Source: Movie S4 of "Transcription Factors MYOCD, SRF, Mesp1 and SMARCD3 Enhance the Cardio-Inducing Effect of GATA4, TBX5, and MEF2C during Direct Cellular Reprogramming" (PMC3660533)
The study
The authors use lentiviruses to overexpress combinations of cardiac transcription factors in cultured mouse embryonic fibroblasts, and test how far each combination moves the cells towards a cardiomyocyte-like state.

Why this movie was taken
It is part of the functional tests. The fibroblasts carry a doxycycline-dependent activator (M2rtTA), the calcium sensor GCaMP3 expressed constitutively (brighter when cytoplasmic calcium rises), and seven doxycycline-inducible factors: GATA4, TBX5, MEF2C, MYOCD, SRF, Mesp1 and SMARCD3. The text describes calcium imaging after 7 days of induction, on an inverted fluorescence microscope. There is one panel. The first frame is greyscale and the last is colour-coded for GCaMP3 intensity (dark blue lowest, bright red highest); they appear to show the same field. The caption gives 0:26, probably the point in the file where the colour version starts, but this is not explained. Colours are signal intensity, not different markers. No clock or scale bar is visible in the two frames seen; frame interval and scale are not stated.

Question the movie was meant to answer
Does cytoplasmic calcium change over time in these cells, and if so, in which cells and with what timing?

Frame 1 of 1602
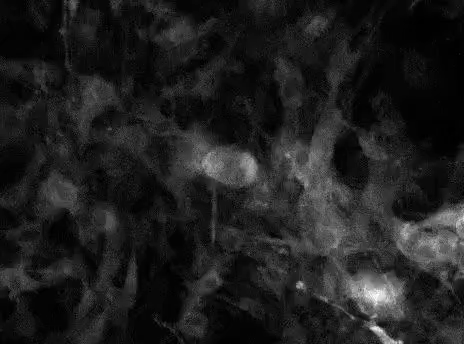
These mouse embryonic fibroblasts are being pushed towards a heart-muscle program. Doxycycline lets M2rtTA switch on seven factors: GATA4, TBX5, MEF2C and SRF bind cardiac genes, MYOCD works as SRF's coactivator, SMARCD3 helps open chromatin, and Mesp1 normally acts early in cardiac mesoderm. In a mature cardiomyocyte, depolarisation opens L-type calcium channels, the entering calcium triggers ryanodine receptors to empty the sarcoplasmic reticulum, and SERCA and the sodium-calcium exchanger clear it, giving brief, repeated transients. Ordinary fibroblasts can also raise calcium, typically in slower, irregular IP3-driven releases, so a flash alone would not prove cardiac identity; rhythm, speed and coupling between neighbours matter more.

Here the cells form a crowded, overlapping layer of spread and elongated bodies, most with dim GCaMP3. A few stand out: a compact oval cell near the centre, a very bright body with a thin bright process close by, and a cluster at the edge of the field whose darker round areas are probably nuclei, which GCaMP3 tends to avoid. Their brightness could mean high calcium, but also more sensor or thicker, rounded cells, some perhaps stressed. One frame cannot separate these; only signal that rises and falls within a cell will reveal calcium cycling.

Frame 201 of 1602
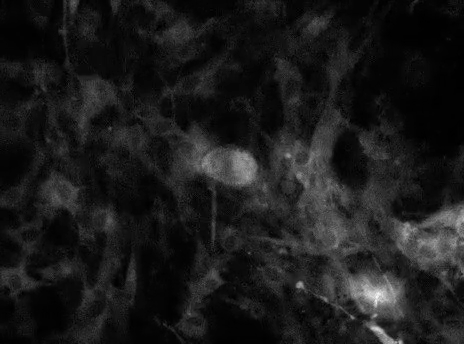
Calcium crosses the compact oval cell near the centre again and again as a one-way wave. Each release starts as a GCaMP3-high cap at the tip facing the elongated cells, sweeps inward and ends at the opposite end about 20 frames later, just as the tip begins to refire. One wave is under way at the start and six more follow, 27 to 42 frames apart; the newest now fills the tip half. In one early wave the tip stays raised until the front reaches the far end, so clearance there lagged. The outline stays put, so this is calcium rather than contraction.

Internal stores probably recruit one another through ryanodine or IP3 receptors; the movie cannot say which. A mature cardiomyocyte's action potential would raise calcium almost everywhere at once.

A dimmer spread cell cut by the field edge, on the side away from the elongated cells, also cycles. It is raised at the start and flashes near frames 49, 109 and 160, brightening almost throughout at once. Its slower rhythm suggests an independent oscillator. The elongated cells, edge cluster and very bright body show only an early dimming shared by the whole field, which is not calcium clearance.

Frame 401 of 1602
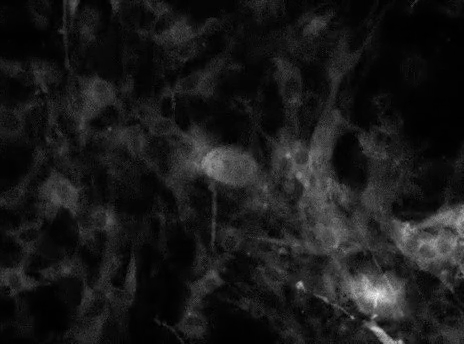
The oval cell launches five more calcium waves, all from the tip facing the elongated cells toward the opposite end, at 30 to 42 frame intervals. GCaMP3 is now raised at that far end because the latest wave, which left the tip near frame 376, has just arrived; the tip half has cleared and should be close to firing again. A small cap at the tip is therefore a wave beginning, not the trailing edge of one leaving.

This order fits regenerative release: calcium from one group of store channels probably triggers the next, while SERCA refills the stores behind the front and lets the tip fire again. The far end brightens less strongly than the tip half, and the front moves more slowly there, so release may be weaker or channels sparser in that half.

The dim cell at the field edge flashes four times, about every 50 to 60 frames, with a fast rise and slower fall. Its flashes fall at varying points of the oval cell's cycle, so the two are not visibly coupled. The elongated cells, edge cluster and very bright body stay steady.

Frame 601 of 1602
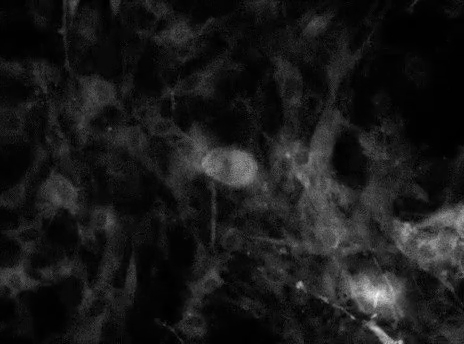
The oval cell fires seven calcium waves in this interval, its quickest run so far, some only about 25 frames apart. Each begins as a GCaMP3-high spot at the tip facing the elongated cells, broadens into a cap, fills nearly half the cell and passes on to the opposite end. In the current frame the tip half is high from a wave that started near frame 595, while the far end is still raised by the wave before it.

The two bright zones are thus successive waves in one cell, and the dimmer band between them is cytoplasm the earlier wave has left and the new one has not reached. Every tip release is followed by a far-end rise, so the ends are one propagating system with a delay, not two separate oscillators. Firing again before the previous wave has finished suggests that stores at the tip recover quickly, probably through SERCA.

The dim cell at the field edge flashes four times, last near frame 598. The elongated cells, edge cluster and very bright body stay steady. Repetition alone does not make either active cell cardiac.

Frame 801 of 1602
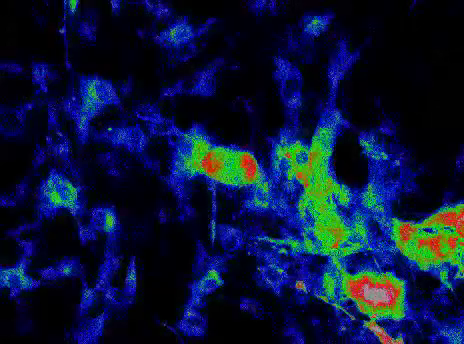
The oval cell sends five more calcium waves from the tip facing the elongated cells to the opposite end, 30 to 39 frames apart, and a sixth has just begun at the tip as the greyscale version ends. Within each wave GCaMP3 falls at the tip first, because clearance follows the front inward; the high zone does not retreat back toward the tip. Renewed release from the same place points to a stable initiation site, where stores refilled by SERCA probably become excitable again. The signal stays regional, unlike the near-synchronous transient of a mature cardiomyocyte.

The dim cell at the field edge flashes near frames 655, 718 and 775 and is quiet just before the switch.

The current frame restarts the same recording with colour-coded intensity, since the oval cell has both ends raised and the dim edge cell is suddenly high again, both as at the start of the movie. I would not read it as the next moment. The apparent gain in the elongated cells and edge cluster comes from that restart and the new display scale; they stayed steady beforehand, so there is still no evidence of coupling.

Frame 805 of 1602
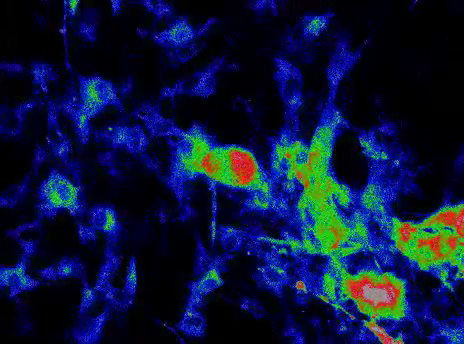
The oval cell is spreading a calcium release inward from the tip facing the elongated cells. Within four frames the narrow GCaMP3-high cap there widens into a broad zone reaching toward mid-cell, while the tip itself stays high. Release is therefore outpacing clearance: calcium diffusing from open store channels probably triggers the next ones, through ryanodine or IP3 receptors, before SCERA-type pumping by SERCA can lower it again. GCaMP3 falls more slowly than it rises, 222 against 60 ms in beating neonatal cardiomyocytes (PMC4630588), which may also keep the tip bright, and the stepped intensity scale makes a graded rise look sharper-edged.

The opposite end dims slightly because the previous wave is ending there, and the lower band between the two zones is cytoplasm that wave has already left. Two waves at different stages share the cell, which is propagation along its length rather than the cell-wide rise of one action potential.

The dim cell at the field edge is still near the top of a flash. The elongated cells, edge cluster and very bright body hold steady, so no calcium spread to them is visible.

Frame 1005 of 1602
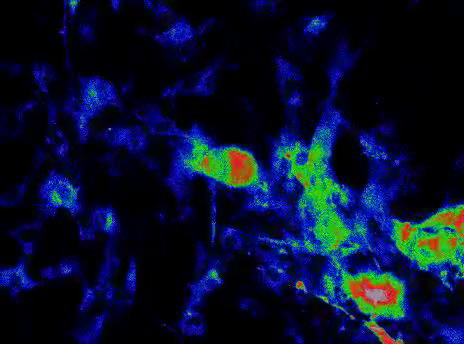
The oval cell keeps sending calcium waves inward from the tip facing the elongated cells, six in this interval, 27 to 42 frames apart. In the current frame the high zone lies toward mid-cell and the tip has begun to dim, so release is passing from store to store while SERCA probably lowers calcium behind it. Each wave takes about 20 frames from tip to far end, some two thirds of the cycle, so a new cap often appears at the tip while the far end is still bright.

Because this is the same recording in a new display, these are the early waves seen again, not additional ones. The intervals vary, so the rhythm is regular but not clock-like.

The dim cell at the field edge repeats its own flashes near frames 850, 910 and 961. It keeps a slower rhythm than the oval cell and does not follow it.

The elongated cells and most other fibroblasts dim together in the first 20 or so frames of the replay, then fade slowly. A drop shared by the whole field without rebound fits bleaching or a recording effect better than calcium clearance.

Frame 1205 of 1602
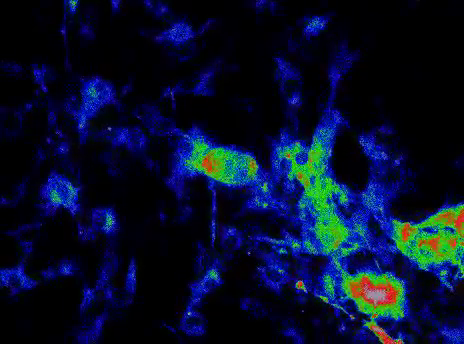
The oval cell finishes one calcium wave at the end away from the elongated cells while a small spot of GCaMP3 at the opposite tip announces the next. Five waves start and cross the cell in this interval, 30 to 42 frames apart, each in the same order: cap at the tip, broad tip-side zone, mid-cell, far end. The far end is therefore high only for part of each cycle and clears before the next wave reaches it.

High ends with a low middle are the stage where one wave is ending as the tip's stores begin releasing again, so a single initiation site explains both. Recovery of the tip before the far end has cleared suggests that each region refills on its own local schedule, probably through SERCA.

The dim cell at the field edge flashes four times, the last near frame 1177, without keeping step with these waves.

The elongated cells, edge cluster and very bright body still show no matching cycles, although near-saturated signal could hide small changes in the bright body. Two cells with unrelated rhythms show active calcium handling, but not a coordinated cardiac beat.

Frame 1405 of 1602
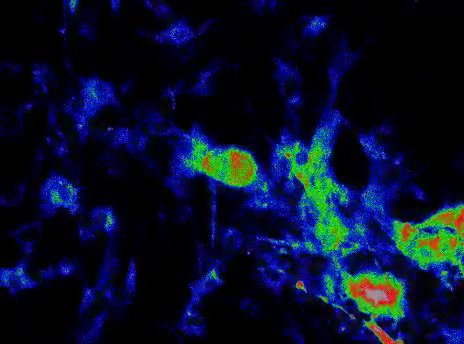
The oval cell has just sent another calcium wave inward from the tip facing the elongated cells, while the previous one fades at the opposite end. GCaMP3 is now high mainly inside the tip, whose edge has begun to dim, and the opposite end has shrunk to a small patch. Seven waves start in this interval, 24 to 42 frames apart, all in the same direction, with release recruiting stores ahead and SERCA probably lowering calcium behind.

Each wave's arrival at the far end overlaps the next start at the tip, so at the shorter intervals the cell is almost never at rest throughout. This suggests a fairly steady rhythm set at one initiation site, with the rest of the cell following; what sets the pace, store refilling or a membrane pacemaker, is not reported here.

The dim cell at the field edge flashes four times, near every 57 frames. Its flash fills the visible cell within a few frames and decays over about 25, a more cell-wide event than the oval cell's wave.

The elongated cells, edge cluster and very bright body stay steady, so neither active cell visibly drives them.

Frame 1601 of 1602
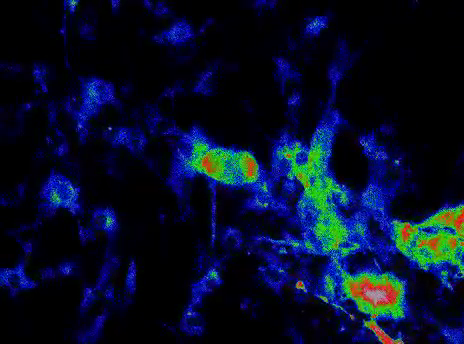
The oval cell keeps firing inward calcium waves to the end of the movie. Five more cross from the tip facing the elongated cells to the opposite end, 30 to 39 frames apart, and a sixth has just appeared as a GCaMP3-high cap at the tip while the far end holds the remains of the one before. No wave reverses, and the rhythm neither slows nor quickens overall, so the tip's stores recover as well at the end as at the start.

The dim cell at the field edge flashes near frames 1456, 1519 and 1576. Across the recording it averages one flash per 56 frames against one wave per 33 or 34 in the oval cell, with no fixed phase between them, so the two cells run on separate clocks.

The elongated cells, edge cluster and very bright body stay steady. Overall, the movie shows sustained, fairly regular calcium cycling in two cells: a slow travelling wave in one, and a nearly cell-wide flash in the other. Neither is visibly coupled to its neighbours, and neither shows contraction.

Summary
The fibroblasts carry seven inducible cardiac factors, and GCaMP3 reports their cytoplasmic calcium. Two cells cycle. The compact oval cell fires about 24 calcium waves in the first 800 frames. Each starts at the tip facing the elongated cells, sweeps to the opposite end in about 20 frames, and is followed by the next after 24 to 42 frames, 33 or 34 on average. Because a new wave starts while the last is finishing, both ends are often high with a low middle. The front slows and weakens in the far half. Calcium probably leaves internal stores, recruits neighbouring release channels, and is pumped back by SERCA. A dimmer spread cell cut by the field edge flashes 14 times after frame 40, every 51 to 63 frames, brightening by about 30% within 3 to 6 frames and recovering over about 25; a thin extension, or an adjoining cell, follows slightly later. The colour version from frame 801 replays the same recording, so its waves are not new. The elongated cells, edge cluster and very bright body show no cycles; they dim early with the whole field, then fade slowly, probably by bleaching. At roughly 30 frames per second, inferred from the 0:26 caption, each version plays for about 27 s, but real elapsed time is unknown.

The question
Yes, calcium changes over time, and in at least two cells. The oval cell carries a repeated one-way wave (compare frames 70, 76, 82 and 94), and the dim edge cell gives briefer, nearly cell-wide flashes (for example near 325 and 598). Both rhythms are fairly regular and steady in file time, without slowing. They keep no fixed phase with each other, so no coupling is visible. Periods in seconds and wave speed in micrometres cannot be given without the real frame interval and scale. Small changes in other cells, or in the near-saturated bright body, could be missed. No uninduced control is shown here, so the movie alone cannot attribute this activity to the factors.

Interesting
1. Every wave whose order could be followed runs inward from the same tip. This could mark clustered ryanodine or IP3 receptors, or a local stimulus from adjacent cells. I am confident of the pattern, unsure of its cause. In iPSC-derived cardiomyocytes, spontaneous transients need L-type entry, ryanodine-receptor and IP3-receptor release and SERCA (PMC3069979). Ryanodine, IP3-receptor blockers and nifedipine, with fast line scans, would separate these routes here.

2. The oval cell cycles calcium without visible shortening: its tip edge moves by less than 1% of cell length and not in step with the waves. Its calcium handling may have advanced further than its sarcomeres, or contractions may be too small to see. Confidence is moderate. Motion tracking at higher magnification, followed by α-actinin and troponin staining of this same cell, would test it.

3. The two active cells behave differently, one with a slow travelling wave and one with a nearly synchronous flash. The flash looks closer to a membrane-triggered transient and the wave closer to store-driven release, but that is a guess. They may have received different factor doses, or be different starting cell types. I am confident of the contrast, not of the explanation. Voltage imaging, lineage tracing, single-cell factor measurements and uninduced controls would help.

